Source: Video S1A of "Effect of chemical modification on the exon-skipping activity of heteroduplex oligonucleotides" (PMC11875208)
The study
The authors pair LNA-based splice-switching oligonucleotides (SSOs) with complementary strands of different chemistry, linkage and length, and test how strand design affects exon skipping and behaviour inside cells.

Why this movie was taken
It belongs to a set comparing several complementary strands, the single-stranded SSO and a mock control. Here, living HEK293 cells were transfected (10 nM, Lipofectamine RNAiMAX) with a duplex whose complementary strand is "Wing", an RNA partially substituted with phosphorothioate 2'-O-methyl RNA. Green is 6-FAM on the SSO; red is Alexa 647 on the complementary strand; yellow means both signals overlap. Grey is phase contrast. One field, one merged panel, 20x objective; the Hoechst nuclear stain is not in the merge. Imaging began immediately after transfection, one image every 30 min until 24 h (49 frames). Scale bar 100 µm.

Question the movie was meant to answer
Where in the cells are the two labelled strands over time, and does the signal of each change?

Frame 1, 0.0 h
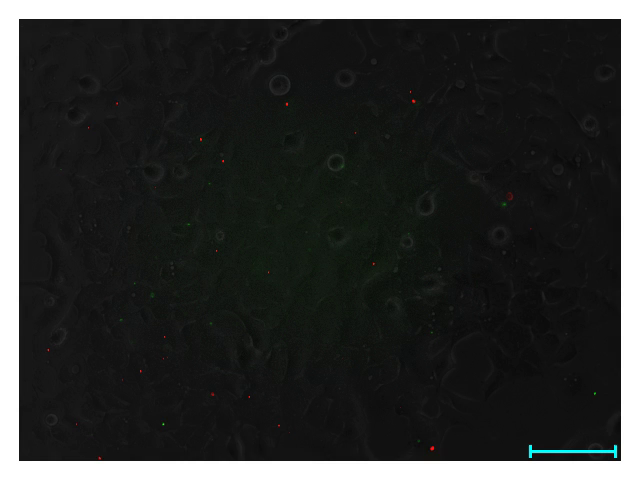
HEK293 cells form a nearly continuous, flattened sheet here, with a few rounded cells that could be dividing, loosely attached or dying. They have just received a duplex: an LNA-based SSO carrying 6-FAM, paired with the "Wing" complementary strand carrying Alexa 647. Cationic lipid packs such duplexes into particles that, in other work, settle onto cells, enter mainly by endocytosis and release only a fraction of their cargo into the cytosol. Freed oligonucleotide can then reach the nucleus, where the SSO must shed its partner to bind pre-mRNA and redirect splicing. Wing's unmodified RNA portions should be open to nucleases, while its phosphorothioate 2'-O-methyl portions should resist them, so the two labels test whether the strands travel together, separate or are lost.

At this point delivery has barely begun. No cell shows a filled cytoplasm or nucleus; the label sits in sparse puncta, probably lipid particles in the medium or on cell surfaces. Most puncta show mainly Alexa 647 and a few mainly 6-FAM, with little overlap. That need not mean the duplex has come apart: 6-FAM may be quenched in packed particles, or particles may drift between exposures. The faint central 6-FAM haze follows no cell outlines, so it is probably background rather than uptake.

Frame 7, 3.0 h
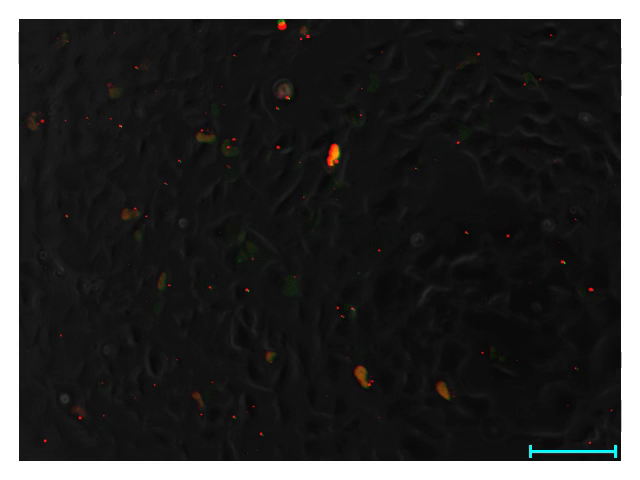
A minority of HEK293 cells have now taken up the duplex and released some of it inside. Smooth, oval bodies of roughly nuclear size, often with puncta beside them, carry both labels. They are probably nuclei filling with oligonucleotide that escaped endosomes, though without Hoechst in the merge this is a guess. The first faint patches, mostly Alexa 647, appeared by 0.5–1 h, and clear double-labelled bodies from 1.5 h.

Release looks abrupt and cell by cell: one cell held only a bright, compact spot until 2.5 h, then lit up broadly by 3 h, as if a large particle load had burst open.

Both strands therefore reach the same compartment, although overlap cannot show that they are still paired. Most puncta remain Alexa 647-dominated while 6-FAM shows in the diffuse pools, which fits 6-FAM being quenched by packing or endosomal acidity until release. A few cells show mainly faint 6-FAM, possibly early strand separation. The central haze has faded without outlining cells, supporting background.

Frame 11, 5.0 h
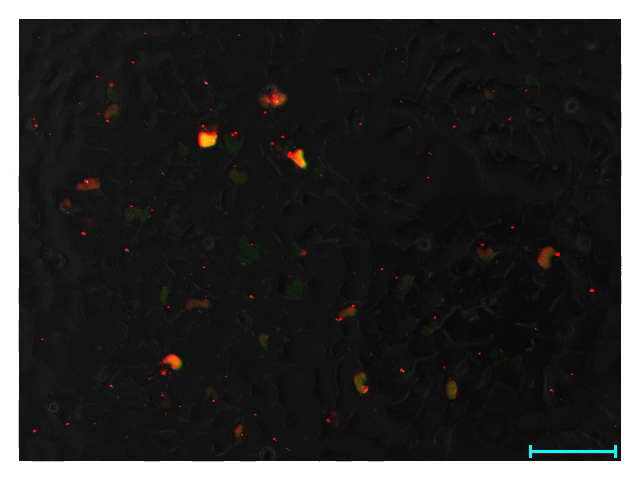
More HEK293 cells are releasing duplex, still abruptly and each on its own schedule. One cell held a compact double-labelled spot beside a faintly filled body from 3.5 to 4.5 h, then lit up strongly by 5.0 h; another went from an Alexa 647 spot at 4.0 h to a bright body at 4.5 h. The first cell had already received a small dose, so one cell can probably release more than once. Its spot showed strong 6-FAM before the burst, so quenching does not silence every packed load.

Newly filled bodies often start Alexa 647-rich, but older ones drift toward 6-FAM: two released by 3.0 h turn yellower, and a dimmer one becomes mostly 6-FAM. The Wing strand, or just its dye-bearing fragment, is probably being lost while the SSO's label stays, fitting nuclease attack on Wing's RNA portions. Alexa 647 bleaching or 6-FAM dequenching could contribute. Many bodies are bean-shaped with puncta in the notch, consistent with nuclei indented by perinuclear endosomes.

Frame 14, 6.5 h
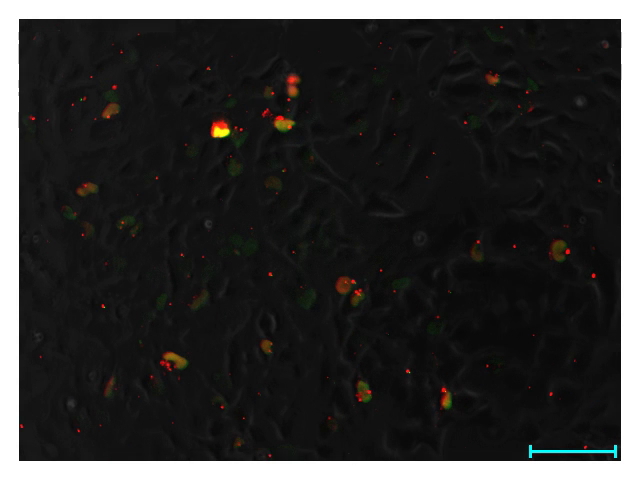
HEK293 cells keep releasing duplex while older doses lose Wing's label, so the strand signals are now parting within single cells. In the notched cell that burst at 4.5 h, diffuse Alexa 647 falls by about half between 5.0 and 6.5 h while 6-FAM stays level and the puncta in its notch remain bright. The burst cell near the brightest one likewise loses Alexa 647 from its filled body but not from adjacent puncta. This makes bleaching a weaker explanation and suggests Wing is lost mainly once free of its particle. The brightest cell cannot be read this way: its Alexa 647 is saturated, and its 6-FAM jumps in one step at 6.0 h, when 6-FAM brightens across the field. The Alexa 647 cap beside it, present since the burst, keeps about the same size; it is probably perinuclear endosomes holding unreleased cargo.

Release remains abrupt: a round, Alexa 647-rich body, absent at 6.0 h, has appeared at 6.5 h. Another cell, faintly 6-FAM-filled until 6.0 h, now shows both labels strongly, supporting repeated dosing of the same cell. Most cells still show little or no label.

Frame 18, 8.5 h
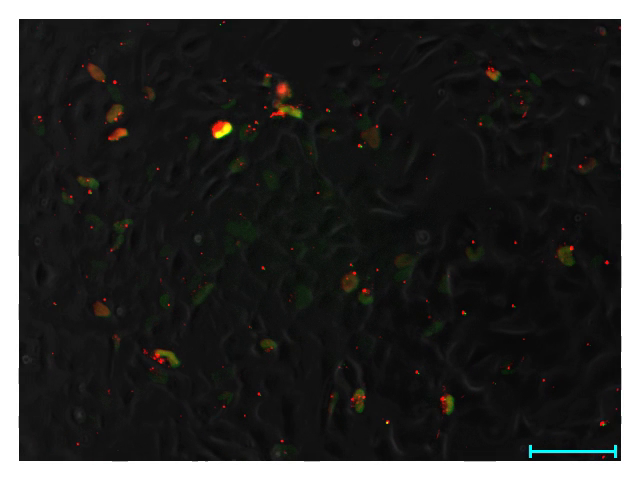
HEK293 cells keep receiving fresh doses while older doses lose Wing's label, so the strand ratio now works as a rough clock of time since release. One cell had only a compact double-labelled spot at 6.5 h and an evenly filled, Alexa 647-rich body beside it by 7.0 h. At least three more cells filled abruptly between 7.5 and 8.0 h.

Older nuclei have shifted the other way: the round body that appeared at 6.5 h is duller and less Alexa 647-rich, and several weaker ones are now mainly 6-FAM, though neighbouring puncta stay bright. All share the same illumination history, so loss that follows release favours nuclease attack on freed Wing, or export of its dye fragment, over simple bleaching. The fade is gradual: the round body loses roughly 40% of its Alexa 647 in two hours while its 6-FAM holds.

The brightest cell keeps its Alexa 647 cap, but its signal is too saturated to judge the ratio. Its neighbour stretched, then thickened, with puncta strung along one side, probably endosomes within an elongating cell.

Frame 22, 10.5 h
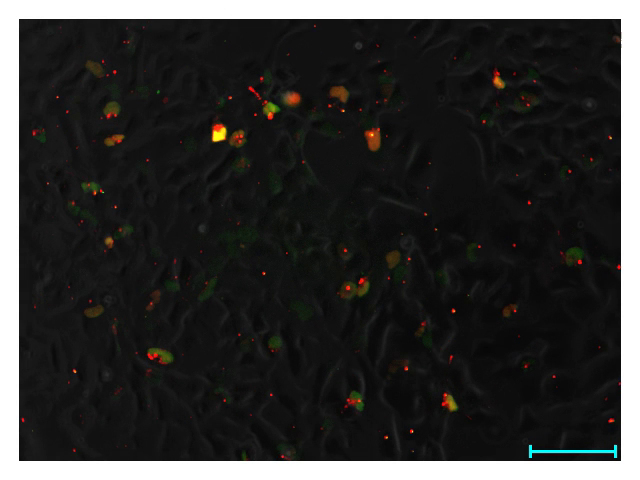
HEK293 cells are still releasing duplex 9 to 10 h after transfection, and some are being dosed again. The cell beside the brightest one held only puncta and a faint 6-FAM body at 8.5 h, but an Alexa 647-rich body filled it by 9.0 h; another filled evenly by 9.5 h. A third cell, dim and fading until 9.5 h, brightened with Alexa 647-rich signal by 10.0 h around a double-labelled spot, probably a late endosomal burst. Such repeat doses reset the strand ratio, so my "clock" reads only the latest release.

Bodies without fresh doses keep losing Wing's label: several that were orange-toned at 8.5 h are now dimmer and olive, while puncta stay bright. One rounded, out-of-focus cell remains Alexa 647-rich throughout, an exception. It may be detached or dying, with Wing degraded or exported poorly. The brightest cell's labelled region narrows and squares off by 10.5 h, perhaps through cell contraction or early toxicity, though saturation hides its ratio.

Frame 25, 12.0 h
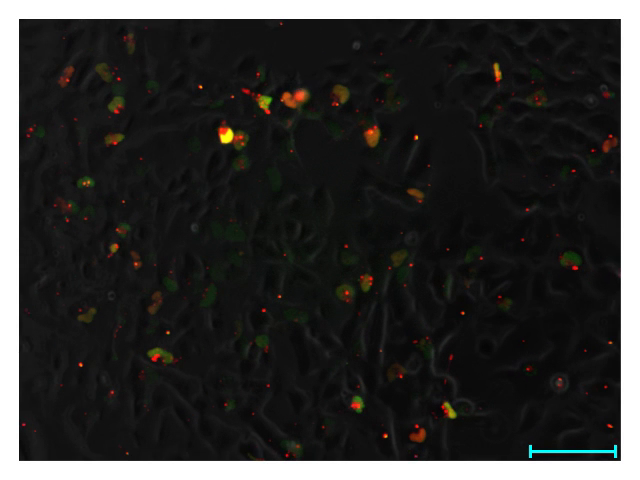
HEK293 cells are still releasing duplex at 11 to 12 h, so the lipid particles remain a slow-acting depot. Two bodies that were absent at 10.5 h have filled evenly by 11.0 h: an oval one beside puncta that were already there, and a heart-shaped one near the lower edge of the field. Others follow by 11.5 h, one against the rounded, out-of-focus cell, and by 12.0 h. All start rich in Alexa 647, so Wing and SSO probably arrive together and part afterwards. The heart-shaped body is already slightly more orange by 12.0 h.

Earlier doses keep losing Wing's label: the punctum-centred body and several others turn from orange-brown to olive while adjacent puncta stay bright. The persistent 6-FAM fits the LNA-based SSO resisting nucleases.

The brightest body rounds up again, which weakens my suggestion of contraction or toxicity. Another body narrows to a thin bar by 12.0 h, perhaps a nucleus squeezed, turned edge-on or condensing.

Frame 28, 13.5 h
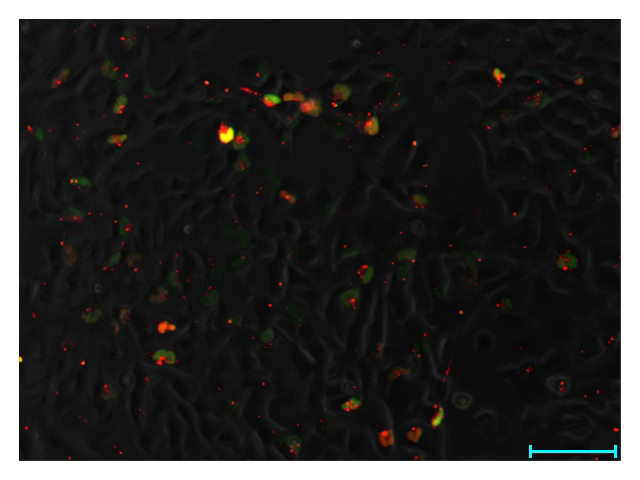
HEK293 cells are still bursting lipid-packed duplex late into the time course, and three bursts here can be traced to a compact spot already in place. Beside the heart-shaped body, a bright double-labelled spot gives way to a filled body by 12.5 h. A spot above the notched cell is replaced by an irregular, Alexa 647-rich body by 13.0 h, and one in the central sheet by a dumbbell-shaped body by 13.5 h. Single large endosomal loads probably rupture, flooding each cell within one frame interval.

Wing's label then fades: the oval body goes from orange to olive between 12.0 and 13.5 h, and another nucleus turns mostly 6-FAM while its puncta stay strongly Alexa 647-positive. This again fits Wing being degraded once released.

The rounded, out-of-focus cell is now becoming yellower, so it looks delayed rather than a true exception, though focus may contribute. The thin bar has widened again, making irreversible condensation unlikely.

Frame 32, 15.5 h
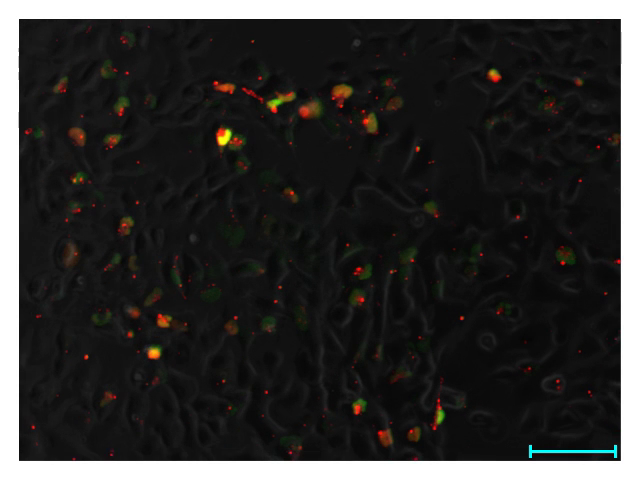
HEK293 cells are still receiving fresh doses at 14 to 15 h, and two more releases trace to a visible load. A body that had aged to olive turned bright and Alexa 647-rich between 14.5 and 15.0 h, just as the double-labelled spot beside it disappeared, which is strong evidence for a burst re-dosing the same nucleus. In the sheet, a lasting compact spot gained a filled body around it by 14.5 to 15.0 h. Other cells filled by 14.0 and 15.0 h.

The notched cell shrank from 14.5 h into a compact, intensely double-labelled block. Rounding up probably concentrated its label, through division or toxicity, though another dose could contribute.

Wing's label keeps fading elsewhere: the irregular body above the notched cell and the narrow body near the rounded cell both shift toward 6-FAM while puncta persist. The rounded cell keeps a distinct Alexa 647 patch beside a 6-FAM-richer zone, so its strand signals are separating in space rather than its Alexa 647 simply fading late.

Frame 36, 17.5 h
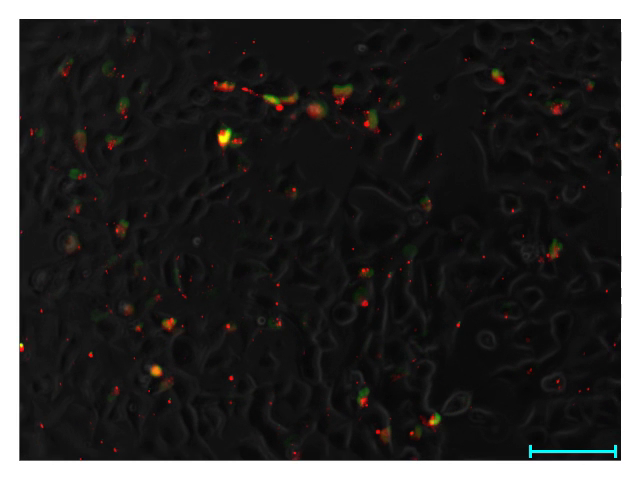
HEK293 cells have not clearly lost SSO, although many look dimmer by 17.5 h. Two weak, mainly 6-FAM bodies in the sheet fade to almost nothing, but both labels drop across the whole field at once, by about a quarter to a third since 15.5 h. Cells dosed at different times should not degrade or export oligonucleotide in step, so a change in focus or exposure is more likely, and weak bodies fall below view first.

Wing and SSO still part in single cells: one with double-labelled spots at 15.5 h becomes a 6-FAM-filled body with Alexa 647 puncta alongside, probably nuclear SSO beside endosomal remnants. Release has not stopped, as a faint Alexa 647-rich body appears below the compact block by 16.5 h and one toward the upper right brightens by 17.0 h, against the general dimming.

The compact block, the former notched cell, stays rounded and undivided for about three hours and shifts position by 17.5 h. That argues against ordinary mitosis and suggests detachment or death.

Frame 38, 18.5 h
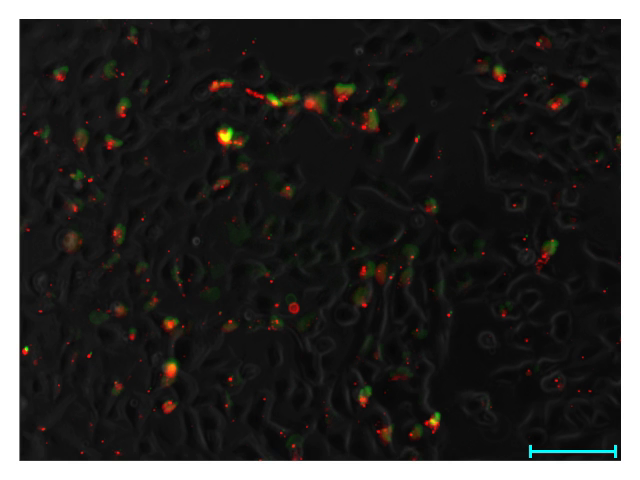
HEK293 cells are still receiving new doses at 18 to 18.5 h. Below the compact block, an Alexa 647-rich body fills around an existing punctum by 18.0 h and is slightly more orange by 18.5 h; other Alexa 647-rich bodies appear at 18.5 h below the brightest cell and in the central sheet.

Many dim, mainly 6-FAM bodies also become visible together at 18.5 h, as both labels brighten across the field. Release here is asynchronous, so a field-wide change in focus or exposure is more likely than mass delivery. Many nuclei may therefore hold lasting low doses that show only in the brighter frames.

An Alexa 647 ring with an offset 6-FAM ring, in different places at 18.0 and 18.5 h, is probably a floating, defocused double-labelled particle moving between exposures, so the medium may still supply cargo. The compact block slides onto its neighbour, so the tapered shape beneath it belongs at least partly to that cell. Its 6-FAM lies about 3 µm to one side of its Alexa 647, but so it does in most labelled bodies, which points to offset images rather than separated strands.

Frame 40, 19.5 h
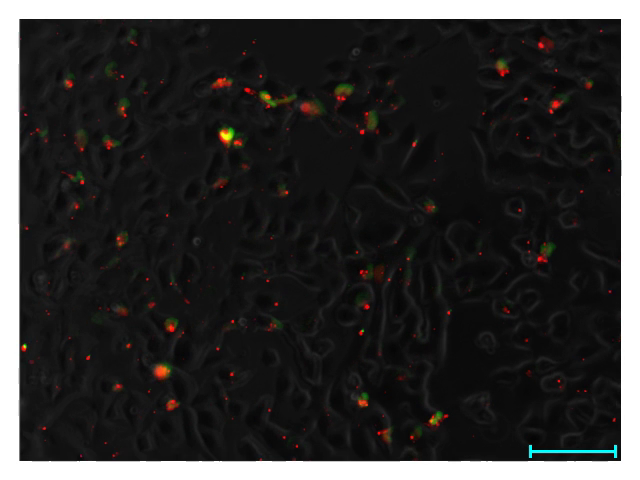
HEK293 cells probably keep the low doses they already hold, even though many dim, mainly 6-FAM bodies that were still visible at 19.0 h vanish together by 19.5 h. Both labels drop by roughly a third or more across the field within this one interval. Nuclease attack, export and dye loss should be staggered among cells dosed at different times, so this supports my view that a focus or exposure change drives their appearance and disappearance. Alexa 647 puncta stay visible, probably because they are compact, so strand ratios in faint nuclei cannot be compared across this step.

Well-loaded cells also need care. Toward the lower left, a double-labelled body seems to gain a 6-FAM-rich rim beside a bright Alexa 647 centre, but nearly every labelled body now shows 6-FAM about 3 µm to the same side, whichever way the cell faces. Most of that rim is therefore probably image offset, not SSO parting from Wing. Below it, the compact block lies over its neighbour as a rounded, double-labelled body; the neighbour's fainter tail drops from view with the general dimming. Division is not visible and no new release is clear. The ring-shaped particle is gone by 19.0 h, consistent with floating.

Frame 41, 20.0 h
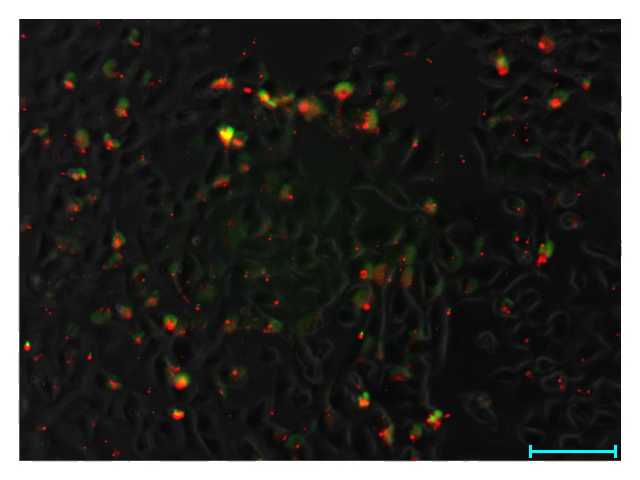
HEK293 cells had not lost their low doses. Many dim bodies, mostly 6-FAM-rich and some carrying diffuse Alexa 647, reappear together across the sheet at 20.0 h, often beside puncta that were already there. Asynchronous endosomal bursts would not refill so many cells at once, so this strengthens the optical explanation. The shapeless central 6-FAM haze returns with them, pointing to exposure or display gain, perhaps with focus. Delivery is therefore wider than the bright cells suggest: many nuclei probably hold a little SSO with less of Wing's label, while Alexa 647 puncta mark cargo still trapped.

No fresh burst can be separated from this brightening. The compact block, still round and double-labelled, has moved about 25 µm and uncovers its neighbour, a cell with a cluster of Alexa 647 puncta and a faint 6-FAM-rich body. The block is therefore probably loosely attached. Just below, the body that filled at 18.0 h draws together into a compact, double-labelled shape, perhaps another cell rounding up; its 6-FAM edge follows the offset seen in other cells. Division or death is not shown in either.

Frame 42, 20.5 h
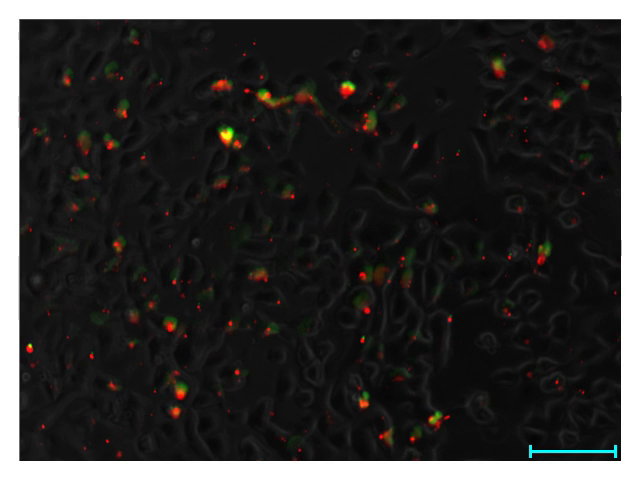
At least one HEK293 cell in the central sheet probably receives a fresh dose. It held only puncta and faint 6-FAM at 20.0 h, yet by 20.5 h an Alexa 647-rich, double-labelled body fills beside them. The faint bodies and central haze dim again over the same interval, so the brightening opposes the field-wide optical change and fits an endosomal burst. Late release therefore continues.

Near the cell-free gap, label also outlines whole cell shapes. An Alexa 647-rich body shifts and now continues into a long, thin process carrying both labels, while its neighbour keeps a curved, double-labelled extension. Some oligonucleotide is therefore probably cytoplasmic, in the cytosol or in strings of endosomes, so not every filled body I called a nucleus need be one. A nearby cell loses its punctate tails and becomes compact, probably by retracting them.

The compact block toward the lower left moves on again. It seems to carry a 6-FAM-rich cap above Alexa 647, but the shift matches that in most other bodies, so it is no evidence that SSO and Wing occupy different places there.

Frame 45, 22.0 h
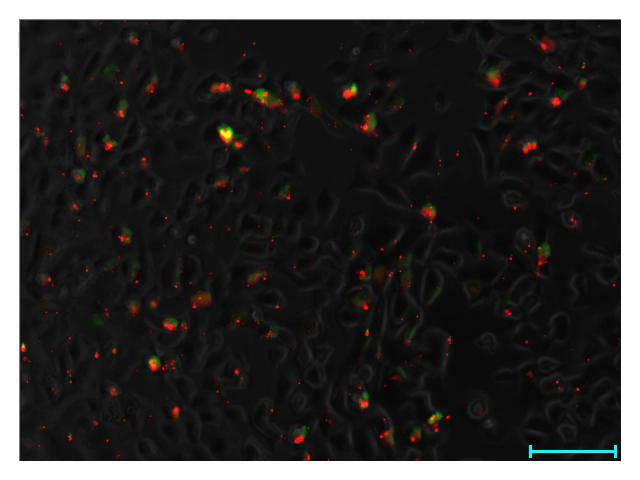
HEK293 cells are still releasing duplex at 22 h. At the tip of a long process beside the cell-free gap, a cell held faint double label and puncta through 21.5 h, then brightened into an Alexa 647-rich body by 22.0 h. In the left-central sheet, another body appears within the same half hour. Weak 6-FAM bodies stay dim elsewhere, so these are probably local endosomal bursts rather than optical changes.

Cells also reshape around their cargo. Toward the right, scattered Alexa 647 puncta gather in a rounding cell by 21.5 h, then form adjoining clumps by 22.0 h. Endosomes may be collecting as it enters mitosis, but no daughter cells are resolved. The compact cell near the gap repeatedly changes shape, and an Alexa 647-rich clump stays apart from a zone holding both labels. That separation is larger than the common image offset allows, so it probably shows trapped cargo beside a released pool. The thin process leading from its neighbour fades to puncta, favouring endosomal cargo there. The compact block toward the lower left jumps about 40 µm between 21.5 and 22.0 h, passing the neighbour whose puncta it had covered. It has now stayed round and undivided for over seven hours, which supports loose attachment and perhaps failing health.

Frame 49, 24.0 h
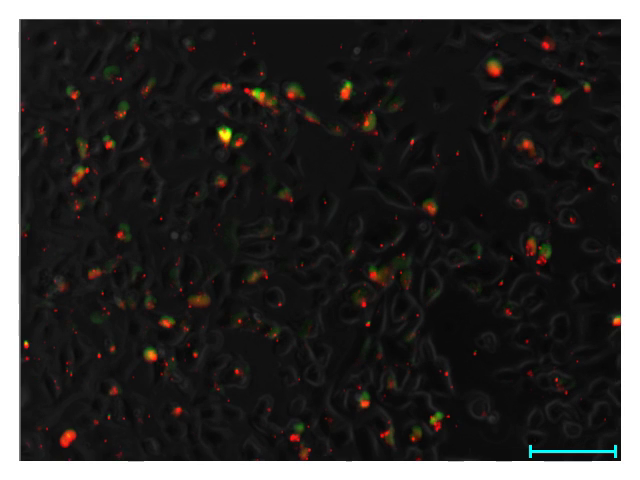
HEK293 cells are still releasing duplex when recording ends at 24 h, and one late burst is again traceable to its source. Near the lower-left corner, a small double-labelled spot brightens by 23.0 h, then a large, Alexa 647-rich body fills around it by 23.5 h, probably as an endosomal load ruptures. Another compact body fills beside puncta in the left sheet by 23.5 h. Toward the right, an Alexa 647-rich body forms by 23.0 h beside a 6-FAM-rich cell, through release or a neighbour moving in.

The oval body in the left-central sheet becomes more evenly double-labelled between 22.0 and 24.0 h, but here Alexa 647 does not fall; 6-FAM rises. It may still have been filling at 22.0 h, and the SSO may be accumulating or dequenching, with a general 6-FAM brightening adding to the change. This body therefore gives no evidence that Wing is being lost.

The rounding cell toward the right gathers its clumps into one cluster inside a single outline, which weakens my suggestion of mitosis. The process near the gap regains diffuse double label by 24.0 h, so its oligonucleotide may not be only endosomal.

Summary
HEK293 cells probably take lipid-packed duplex into endosomes and release it in abrupt, cell-by-cell bursts. At 0 h, only scattered puncta carried label. Clear double-labelled bodies, probably mostly nuclei, appeared from 1.5 h, and new ones kept filling until 23.5 h. Several arose at a compact spot within one frame interval (12.5–13.5, 15.0 and 23.5 h), and some cells appeared to receive repeat doses. Both strands usually arrived together, with Alexa 647 strong. Diffuse Alexa 647 then fell, typically by about a third over 3 h and faster in some cells, while 6-FAM held and nearby puncta stayed bright (5.0–8.5 and 12–13.5 h). This fits loss of Wing, or its dye fragment, after release, with the SSO label lasting longer. Faint bodies vanished and returned together between 17.5 and 20.5 h as both labels changed across the field, so SSO loss cannot be judged there.

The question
The movie answers this partly. Alexa 647 is mainly in puncta throughout, and both labels fill probable nuclei after release, with some signal in cell processes (20.5 h). In many released pools Alexa 647 falls while 6-FAM persists, most clearly up to 13.5 h. Adjacent 6-FAM and Alexa 647 zones after about 17 h are mostly not biological: the two images are offset by about 3 µm in the same direction in nearly all cells. A few cells do keep Alexa 647 clumps beside a 6-FAM-filled or double-labelled body (17.5 and 22 h). Continuing releases keep total signal from falling steadily. Overlap cannot prove pairing; in other lipid-transfected DNA/RNA duplexes the strands parted around endosomal release, and the active strand entered nuclei more efficiently (PMC7933600). Quenching, saturation and frame-to-frame gain changes limit intensity readings. Without Hoechst, nuclear location is inferred. This movie alone cannot compare Wing with other strands or show exon skipping.

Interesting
Endosomal loads burst abruptly, even at 23.5 h, and some cells seem to be re-dosed. Rare large ruptures may dominate delivery. I am fairly confident of the abruptness but not the mechanism; galectin-9 reporters imaged every minute, with medium washed out at 4 h, would test rupture and separate stored from newly taken-up cargo.

Alexa 647 fades in diffuse pools but not in neighbouring puncta, suggesting that packing protects Wing. In two companion movies with other, unidentified strands, newly filled bodies lost about 85% of Alexa 647 within 30 min, or only about 15% over 3 h. If illumination matched, bleaching alone cannot explain such differences, and strand chemistry probably sets the rate. Confidence is moderate, because dye export could also differ; swapped dyes and gel analysis of recovered strands would test this.

One strongly loaded cell, the former notched cell, shrinks at 14.5 h and stays round and undivided to 24 h, at times sliding over a neighbour and moving up to 40 µm in half an hour. A large dose may harm attachment, or a failing cell may concentrate its label. Confidence is low; viability and caspase dyes, with lipid-only and mock controls, would separate these.

